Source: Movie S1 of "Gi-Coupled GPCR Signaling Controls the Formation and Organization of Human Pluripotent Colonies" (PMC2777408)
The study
The authors use two bacterial toxins to change GPCR signalling in human embryonic stem (hES) and induced pluripotent stem cells, and test whether this matters for the form and organization of their colonies. Pertussis toxin uncouples Gi-family proteins from their receptors; cholera toxin keeps Gs constitutively active.

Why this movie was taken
It is the basic time-lapse comparison of treatments. Colonies of hES cells (H9 is the line named in the methods) grow on Matrigel without feeder cells. Three panels side by side, labelled in the frames: control medium (left), pertussis toxin (middle), cholera toxin (right). Methods doses are 200 ng/ml pertussis toxin and 10 µg/ml cholera toxin. Imaging is phase contrast with no fluorescent marker; grey levels are optical contrast only. Stated capture interval 5 min; the printed clock (h:min:s) runs from about 0 to 11 h 46 min, and some digits look blended between frames. Scale bar 200 µm.

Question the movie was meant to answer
Does either toxin change the shape, extent or outline of the colonies over about 12 h compared with control, and if so, how and when?

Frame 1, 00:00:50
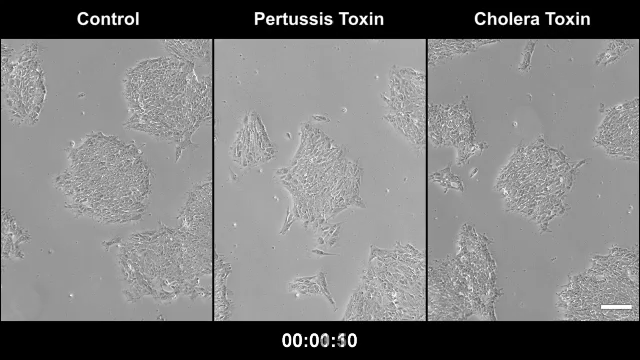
Human embryonic stem cells grow as epithelial sheets: E-cadherin junctions bind neighbours together, integrins grip the Matrigel, and actomyosin tension balances protrusion at the colony rim. Cell-surface GPCRs can tune that balance. Gi normally restrains adenylyl cyclase and also releases Gβγ, which in other cells drives PI3K and Rac at leading edges; Gs raises cAMP. Pertussis toxin cuts receptors off from Gi, whereas cholera toxin locks Gs on. Both can raise cAMP, but only pertussis toxin removes receptor-driven Gi and Gβγ signalling, so comparing them helps separate the two routes.

At the start, all three cultures hold cohesive, well-spread colonies of tightly packed cells with bare matrix between them. The central control colony is compact and nearly round, and the central cholera-toxin colony is similar, with a few short projections. The pertussis-toxin colonies already look different: cells are elongated, aligned in parallel in the small neighbouring colony, and the large colony's margin bows inward between pointed corners, as expected where a tense edge hangs between firm adhesions. A few cells sit apart from it. This could be an early toxin effect, if exposure preceded filming, or ordinary colony variation; one frame cannot decide, so each colony's later change must be judged against its own starting shape.

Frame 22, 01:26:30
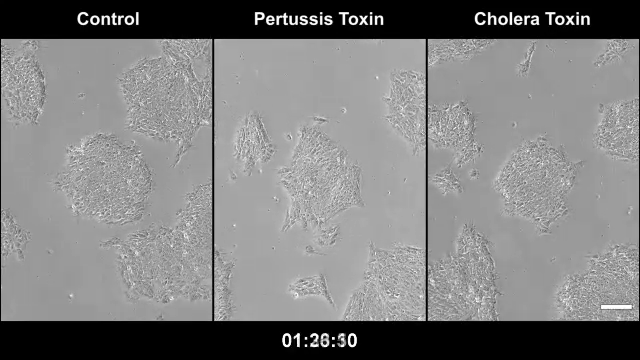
Over these first 86 minutes, cells remodel colony rims locally while each sheet holds together. In control medium, the upper colony advances modestly into bare matrix on its free side and its sharp lower corner blunts, while its trailing tail of cells persists; the central colony stays nearly round. Protrusion is probably spreading the sheet while junctional tension evens out the rim. The central cholera-toxin colony also becomes slightly smoother as its side projection shortens, so constitutive Gs has not visibly stopped cohesion or rim remodelling.

The large pertussis-toxin colony keeps its inward-bowed margins and pointed corners, suggesting that its anchor points hold. Below it, the loose cells gather into a more compact clump and a spindle-shaped cell shortens, so these cells can still move and contract. The small colony narrows and its base becomes ragged.

The difference between treatments is still mostly the one present at the start. In other cells, pertussis toxin often needs an hour or more to enter and modify Gi; with exposure time unknown, its effect cannot yet be separated from colony variation.

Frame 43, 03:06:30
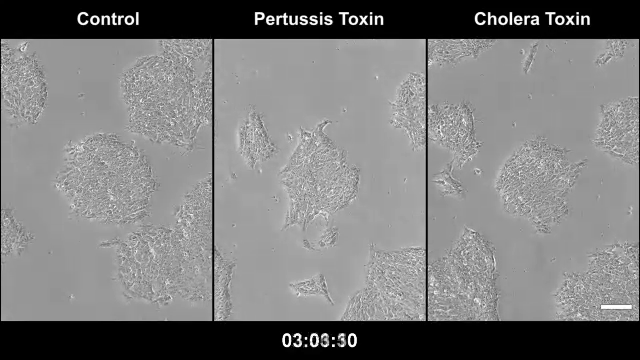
Pertussis-treated colonies now begin to draw in, after holding their area until about 1:45. Together they lose about 9% of their covered area over this interval, while control and cholera-toxin sheets gain 1-2%. The partly visible upper neighbour retreats most, by almost a quarter of its visible area; the small colony and the angular clump beneath lose about a tenth and the main colony about 4%. Several colonies retreating together after a steady start fits the slow onset typical of Gi-dependent pertussis effects [PMC3202852], although exposure time is unknown. Contraction probably now outweighs protrusion at these rims.

The main colony's sharp side corner gives way from about 2:16 and its margin is convex by 2:46, so that anchor was not permanent. At its opposite end a spindle cell joins as a hooked projection. Below, another lone cell swings round until it meets a short process from the colony near 2:30. From about 2:40 the rim between that process and the loose clump pulls back behind a concave edge, leaving fine fibres across a widening cell-free gap. The links are therefore partly a new contact and partly remnants of a withdrawing rim.

In control medium, the upper colony withdraws its trailing tail and the central colony stays compact. The central cholera-toxin colony keeps its extent and bears short side projections.

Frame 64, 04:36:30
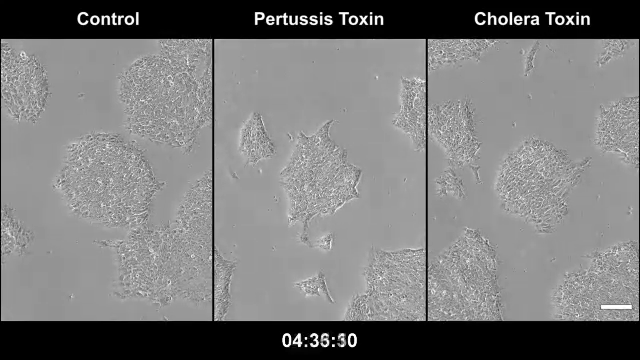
Rim tension is reshaping and shrinking pertussis-treated colonies between a few persistent anchors. The main colony's rounded flank regains a pointed corner and inward notch from about 4:06, so the earlier rounding was temporary. The partly visible upper neighbour, whose free side already carried small points, squares its upper shoulder into a corner by 4:23-4:36, and the small colony sharpens into a near-triangle with a straighter edge. These colonies continue to lose area: about 6% in the main colony and about a tenth in the small colony and upper neighbour. Loss of Gi signalling may weaken protrusion between anchors or slow adhesion release, letting contractile edges pull inward; in other hES colonies the edge is where inward traction is strongest [PMC4585749]. Below, the fine fibres on one side of the loop disappear as the clump compacts. The colony's process thickens into a stalk joined to the former lone cell, which still holds the clump by a thin process.

In control, the central and lower colonies touch by about 3:26 and then fill the gap between their facing rims, while free margins stay rounded. The central cholera-toxin colony keeps its outline and side projection, and its panel gains about as much area as control (3-4%). If cAMP is elevated there, as expected, cAMP alone probably does not produce the scalloping or the retraction.

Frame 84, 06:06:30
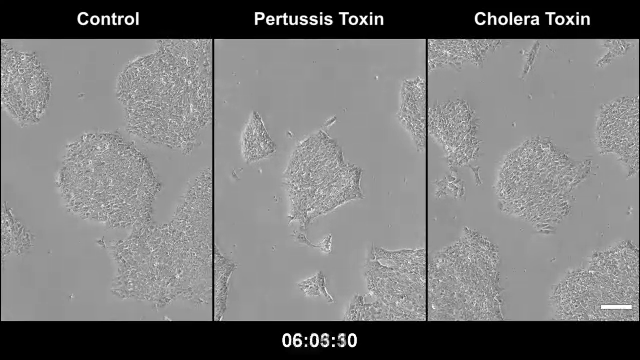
Pertussis-treated cells are losing some rim attachments while others stay under tension, and their sheets still shrink, though more slowly: about 3% over this interval, against gains of about 4% in control and cholera toxin. The main colony's upper notch fills out by about 5:06 as its neighbouring corner disappears. The spindle cell that had joined its tip stretches on a thinning neck and separates by about 5:53. Its flank moves slightly inward, but the opposite corners and the bowed edge between them persist. Below, the cell joining the colony to the clump draws its process out into a thin strand. In the larger colony beneath, a smooth gap opens behind the upper edge near 5:53, and a second one beside the side notch near 6:00, with a rounded cell at its mouth. Contractile pull probably parts cells there, although very flat cells could look similar. The upper neighbour blunts its corners and draws in further.

In control, the two joined colonies broaden their bridge into a smooth curve and the central colony loses its small side point. A cell at the end of the lower colony's side projection parts from its sheet between about 5:20 and 6:06, so loss of a single-cell contact is not toxin-specific. The central cholera-toxin colony spreads by about 4%. Area loss with internal gaps, rather than fragile contacts alone, now best distinguishes pertussis toxin.

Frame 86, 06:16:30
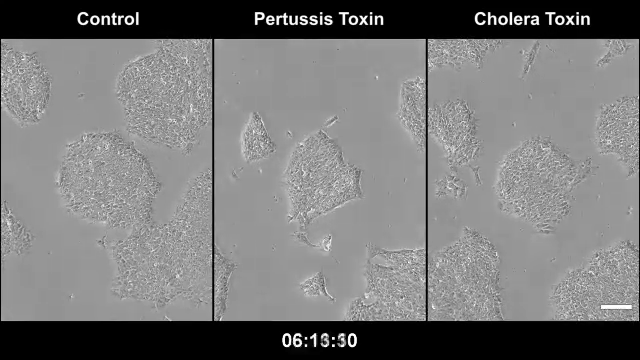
Tension in the large lower pertussis-toxin colony keeps parting cells behind its upper edge. The gap there widens abruptly by 6:16 as the small bridge of cells beside it is drawn out, leaving only a fine strand between the gap and the free margin and a narrow band of cells above it, still held at its pointed outer corner. The bridge cells have probably lost some attachments and been stretched under contractile pull, while the corner's matrix adhesions hold. A real break in the cell layer fits the smooth, sharply bounded gap better than the very flat cell suggested earlier, though phase contrast could miss a thin remnant. The second gap beside the side notch stays open.

The clump tethered to the main colony draws in slightly, and a fine thread now extends from its far side. This is probably a retraction fibre, membrane left attached to matrix as the cell body pulls away, although a new thin protrusion is possible. The tether persists and the main colony keeps its corners.

Control and cholera-toxin colonies show no clear change over these ten minutes, so the gaps tearing open at this moment are in the pertussis-treated sheet.

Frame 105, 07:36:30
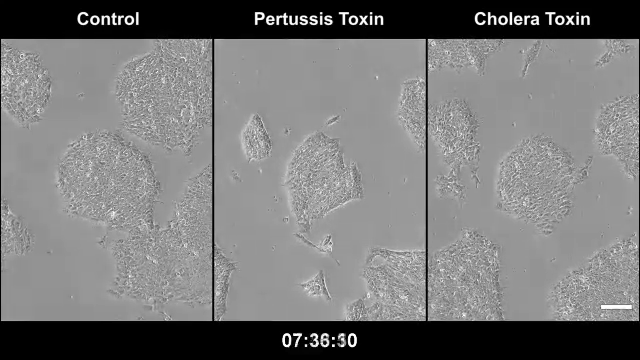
Pertussis-treated cells are now repairing or relaxing some strained edges, so the breakage has not spread. In the large lower colony, the gap behind the upper edge stays closed off by a thin band of cells, is widest near 7:00 and is smaller by 7:36, while the sharp outer corner becomes blunt. Either this anchor slipped and let the band relax, or neighbouring cells spread into the gap. The second gap beside the side notch persists. The small colony rounds from a triangle into an oval and loses another tenth of its area, while the main colony develops a deeper flank notch and keeps its lower corners. The cell tethering the clump is pulled into a straight, taut spindle.

Control colonies keep their broad bridge and their free rims advance. In cholera toxin, the loose cluster reaches the colony above it and appears to join, while the central colony's side projection narrows at its base. Control and cholera-toxin sheets each gain about 4% here, whereas total pertussis-treated area holds level. Persistent Gs activation therefore permits contact and spreading. The pertussis response has passed from early retraction to a stalled state with fluctuating margins.

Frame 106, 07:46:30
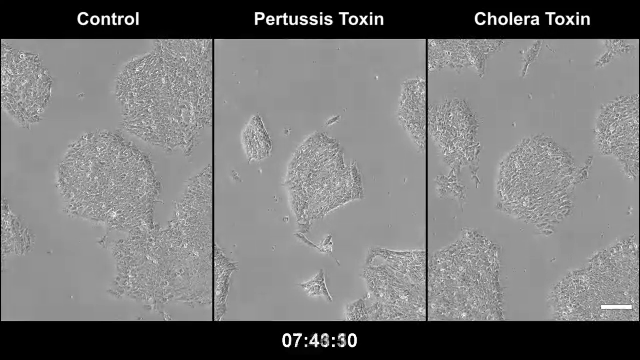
The pertussis-treated rim is mostly holding its shape over these ten minutes, so adhesion and contraction are close to balanced after the earlier breakage and recovery. The one modest change is in the main colony, where the small point above the flank notch draws back and blunts while the notch and the lower outer corner stay in place. A few cells there have probably released a weak matrix contact and been pulled in by cortical tension, although loss of a thin protrusion would look similar.

In the large lower colony, the hole remains enclosed without clearly closing or reopening, so recovery has paused rather than finished. The clump's far thread keeps its length and end point, which fits an anchored retraction fibre better than an advancing protrusion.

Control and cholera-toxin colonies show no clear change. This short interval adds no evidence for progressive shrinkage or expansion under either toxin.

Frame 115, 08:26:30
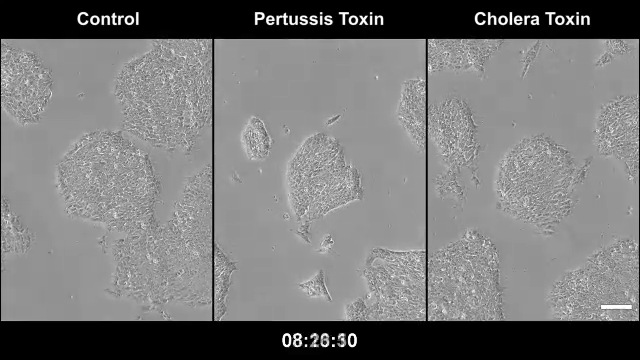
The pertussis-treated colony loses its link to the satellite clump, another of its thin contacts to fail under load. The linking cell, stretched as a spindle, holds through about 8:13, then parts from the clump by 8:26. Its tapered body draws back toward the colony's tip while the clump stays nearly in place and becomes more compact. This order suggests that the strand broke or detached under contractile tension while the clump kept its own grip on the matrix. The fine thread on the clump's far side becomes fainter but is still present, consistent with a thinning retraction fibre. The main colony's free flank shifts slightly inward, but its lower outer corner and bowed edge persist, so losing the clump does not collapse the colony. In the large lower colony, the gap behind the upper edge becomes smaller but stays open, so repair is slow.

In control, by contrast, the upper colony reaches the central one: their facing corners touch by about 8:26, so all three large colonies are now connected, with rounded free rims elsewhere. The central cholera-toxin colony spreads slightly, while its side projection settles closer to the rim and remains attached. Control sheets make broad, lasting contacts as they advance, whereas this pertussis-treated link stayed one cell wide until it failed.

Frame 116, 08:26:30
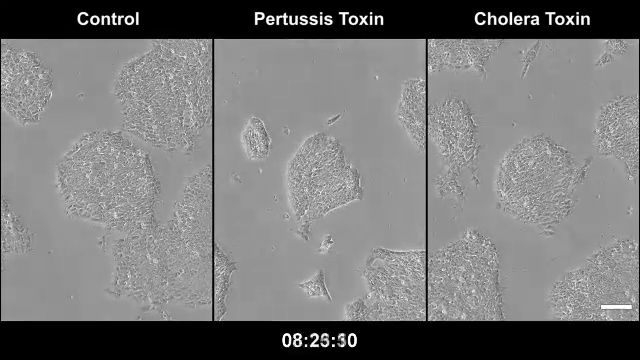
The two ends of the broken pertussis-toxin tether recoil slightly between these frames, which carry nearly the same blended clock reading and are probably no more than one capture interval apart. The stub at the colony's tip loses its pointed end and becomes a blunt, compact foot, and the clump pulls in the small foot that faced it. Both movements are short and local, as expected when a thin contact that bore little of the colony's overall tension lets go. Neither side visibly reaches back across the gap, but the interval is too short to show whether they can reconnect. In the main colony, the lower outer corner, the bowed edge beside it and the flank notch all stay in place, so matrix grip and cortical tension are balanced there for the moment. The spindle cell released earlier also remains detached, and the gap in the large lower colony persists.

Control and cholera-toxin colonies keep their outlines, and the new contact between the upper and central control colonies holds.

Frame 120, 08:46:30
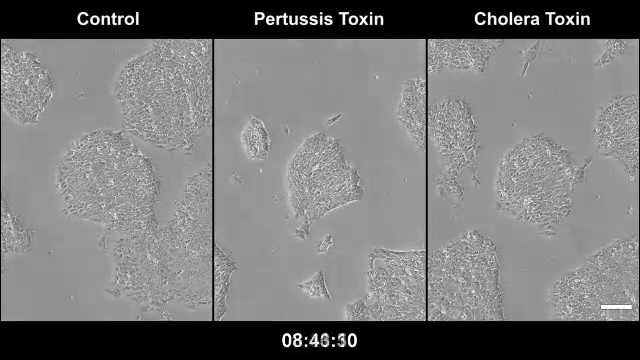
The large lower pertussis-toxin colony is tightening its margin around the damaged corner. Its side shoulder draws inward while the rounded corner above becomes squarer and its upper edge straightens, mostly by about 8:36. A rim cell has probably regained grip at the corner as contractile cables shorten the edges on either side, although a shift of the existing band would look similar. The gap behind that edge is still visible, so the layer has reshaped without fully repairing.

The main pertussis-toxin colony keeps its notch, lower outer corner and bowed edge. The broken tether's stub stays as a compact foot at the colony's tip, while the freed clump becomes slimmer without reconnecting; each seems to hold its own matrix contacts.

Control rims and their bridges change little. The central cholera-toxin colony also keeps its rounded extent and side projection. Corner sharpening costs the lower colony about 3% of its area, a small retraction that again points to local changes in tension and adhesion under pertussis toxin.

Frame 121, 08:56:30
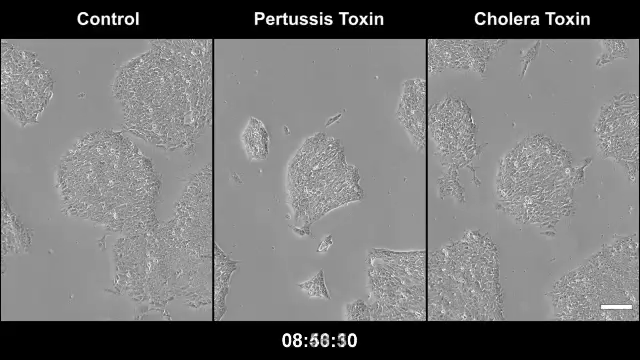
The pertussis-treated main colony is absorbing the remnant of its broken tether. Its tip thickens and the narrow neck largely disappears, leaving the foot as a flattened cell or cells lying crosswise against the rim, and the bowed edge now runs almost directly into it. The foot probably loses grip and is reeled in by junctional and cortical tension, while neighbouring cells spread into the neck. This corrects my view that the foot was holding its place. The freed clump slims into a spindle but does not reconnect.

In the large lower colony, the gap behind the upper edge shrinks as its lower side fills in, while the corner stays square, so repair resumes under tension. Its opposite neighbour sharpens a rim point into a fine spike, probably a newly loaded anchor.

Control and central cholera-toxin colonies keep their extent. Pertussis-treated cells can still heal and reincorporate contacts, which argues against a general loss of cohesion.

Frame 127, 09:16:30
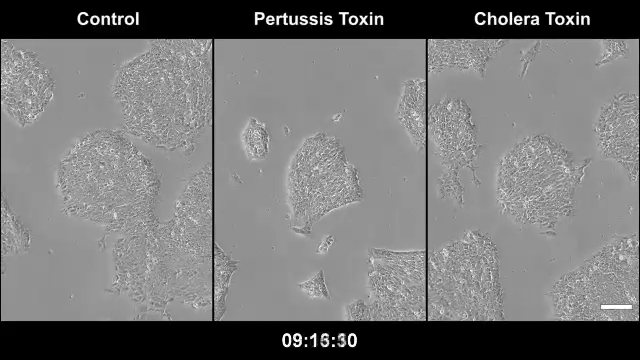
The isolated spindle cell beside the pertussis-treated main colony abruptly gives up its stretched shape. It stays elongated through about 9:06, then by 9:13 shortens into a small, compact, irregular body near the same place and remains so at 9:16. Its end adhesions have probably released and let cortical actomyosin pull the cell in. Rounding for mitosis is possible, but no division is visible. Death is another candidate, because isolated hES cells in other cultures are prone to myosin-driven blebbing and apoptosis once they lose E-cadherin contacts; the next hours could separate these.

The small pertussis-treated colony draws its upper tip in slightly and becomes more ragged. The main colony keeps its bowed edge, lower corner and reabsorbed foot, and the freed clump stays separate, so the spindle cell's collapse is a local event.

Control colonies keep their bridge and rounded rims. The cholera-toxin colony's side projection thins somewhat but stays attached. Neither toxin visibly changes overall colony extent here.

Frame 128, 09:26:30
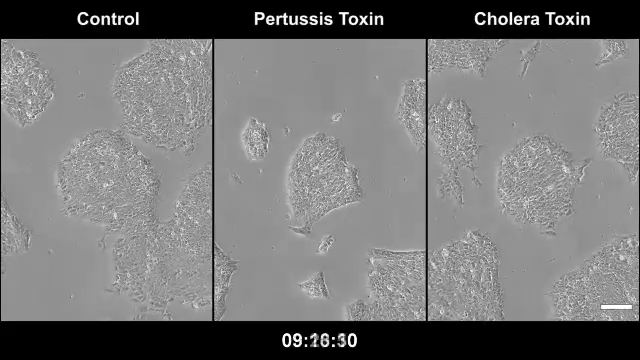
The pertussis-treated cultures are mostly holding steady over these ten minutes, with matrix grip and contractile tension again near balance. The main colony keeps its flank notch, lower outer corner, bowed edge and crosswise foot, so the collapse of the nearby spindle cell does not spread to the sheet. That cell stays compact in nearly the same place. It has not respread, divided or visibly fragmented, so loss of adhesion, mitotic rounding and early death all remain possible. A second, smaller detached body between the main and small colonies looks slightly shorter, perhaps another weakly attached cell drawing in, but the change is close to the limit of what phase contrast resolves here.

The freed clump remains separate, and the square-cornered lower colony holds its taut upper edge. Control colonies keep their bridge and rounded rims, and the central cholera-toxin colony keeps its extent and thin side projection. This interval adds no sign of progressive shrinkage or expansion under either toxin.

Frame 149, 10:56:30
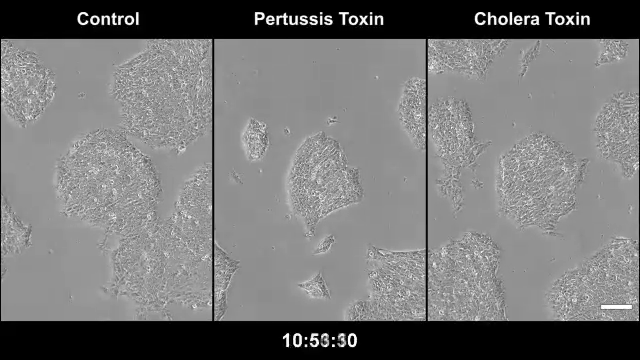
Control and cholera-toxin sheets keep spreading, each gaining about 4% over this interval, while pertussis-treated area stays level; rims in all three cultures are still taking up loose projections. In pertussis toxin, the main colony's crosswise foot collapses abruptly at about 9:46 into a small knob, leaving a tapered tip that persists; its matrix grip has probably failed. The notch, lower outer corner and bowed edge remain. The square corner of the large lower colony becomes a sharper point, its upper edge sags inward and a new cleft opens just inside the corner by about 10:50. The old gap beneath persists as a smooth strip and seems to reach the side margin from about 10:23, so this corner is increasingly cut off from the sheet while its adhesion holds. The freed clump stretches into a slimmer spindle without reconnecting. The collapsed spindle cell stays small and has neither respread nor visibly divided, making mitotic rounding less likely than detachment or death.

In cholera toxin, the central colony folds its side projection against the rim as an angular flap, while the colony beside it extends a new side projection. In control, ragged cells at the upper colony's lower corner contract into a compact body by about 10:06, so local retraction is not toxin-specific.

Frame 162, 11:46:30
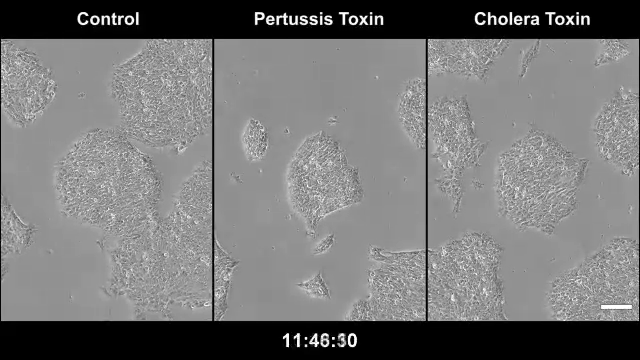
Cholera-toxin cells are still able to release, retract and reintegrate rim projections. The central colony's lower foot loses its thin lateral tail by about 11:06, becomes a compact knob, then flattens into a blunt point by 11:46. Its matrix grip probably fails first, letting cortical tension reel it in before the cells respread. The side projection stays as an angular flap. The neighbouring colony partly draws back its new side projection, and a stellate cell that hung from it by a fine strand is free by about 11:13.

In pertussis toxin, the small colony smooths into a narrow oval, while the main colony keeps its notch, lower corner and tapered tip. The lower colony's sharp corner holds between two clefts, the clump stays separate, and the collapsed spindle cell has not recovered. In control, the large colonies keep their bridges, but a small colony at the field edge acquires a pointed corner with an inward-bowed rim, so this shape is not unique to pertussis toxin.

Over the movie, covered area grows by about a quarter in control and in cholera toxin but falls by about a fifth in pertussis toxin, consistent with weaker Gi-dependent protrusion or adhesion, or with stronger tension. Pre-existing differences and few colonies prevent a firm causal conclusion; growth under cholera toxin suggests cAMP alone does not explain the loss.

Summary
Human ES cells form epithelial sheets in which E-cadherin junctions and actomyosin contraction oppose rim protrusion and matrix grip. Control cells kept spreading while staying cohesive: covered area grew by about 24%, the central and lower colonies touched by about 3:26 and broadened their bridge, and the upper colony joined them by about 8:26. Cholera-toxin sheets grew just as much, by about 26%, while reabsorbing and re-forming projections. Cell division probably contributes to both.

Pertussis-treated cells had elongated shapes and bowed edges from the start, but their colonies held their area until about 1:45. They then drew in together, losing about 17% by 6:06 and 22% by 11:46. The small colony lost 40-50% of its area, the visible part of the upper neighbour about 43%, the angular clump about a third, the main colony 15-20% and the large lower colony about 12%. Meanwhile rims alternated between retraction, anchoring and partial repair. A lone cell linked the main colony to a neighbouring clump near 2:30 and the link broke by 8:26. Gaps opened in the lower colony near 5:53-6:00; the upper one stayed enclosed, widened by 6:16, narrowed by 8:56 but never fully closed, and ended as a cleft beneath an almost isolated corner. A detached spindle cell collapsed by 9:16. Loss of Gi signalling probably shifts the balance from protrusion toward contraction.

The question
Yes for pertussis toxin, within this small sample. Its colonies become smaller, with notched, angular or tapered outlines, while control colonies spread and merge; the frames at 00:00:50, 06:06:30 and 11:46:30 show this. The retraction starts about 1:45-2:15 into the recording, is fastest until about 5:15, and has largely slowed by 06:06, when over three-quarters of the final loss has occurred. It is uneven: smaller colonies lose proportionally more, and one colony cropped by the field edge does not shrink. Cholera-treated colonies match control in extent, with only local rim changes. Ordinary cAMP elevation therefore does not readily explain the pertussis response, although cAMP was not measured. Initial shape differences, unknown exposure time, few colonies and cropped edges prevent firm causality. Broken single-cell contacts and one bowed, pointed rim also appear in control, and a broken strand in cholera toxin, so these features alone do not identify the pertussis effect.

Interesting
1. Pertussis-treated colonies keep their area for nearly two hours, retract together, then nearly stop. Slow onset is typical of Gi-dependent effects of this toxin, whereas effects of its binding subunit are rapid [PMC3202852], so the delay favours loss of Gi coupling if toxin was added just before filming. The timing is well supported here; the cause is not, because exposure time is unknown. Test with recorded addition times, the B-oligomer alone and a toxin-resistant Gi.

2. Small pertussis-treated colonies lose a larger share of area than large ones. In other hES colonies traction is concentrated at the edge [PMC4585749], so a fixed rim retraction would cost a small colony proportionally more. Confidence is moderate for the ranking and low for the explanation, with one or two colonies per size. Tighter packing, greater height or cell loss could each contribute. Test with colonies of graded size, nuclear counts, confocal height, traction measurements and ROCK or myosin inhibition.

3. Stretched cells at pertussis-treated margins give way abruptly: the isolated spindle cell shortens by 9:16 and does not recover, and the foot cell still attached to the main colony collapses at about 9:46. Sudden adhesion failure under tension would explain both, and the second case suggests that one junction is not enough to prevent it. Confidence is low: these are two cells, and death is possible for either. Test many rim and isolated cells in every treatment with adhesion and caspase reporters, with and without ROCK inhibitor.

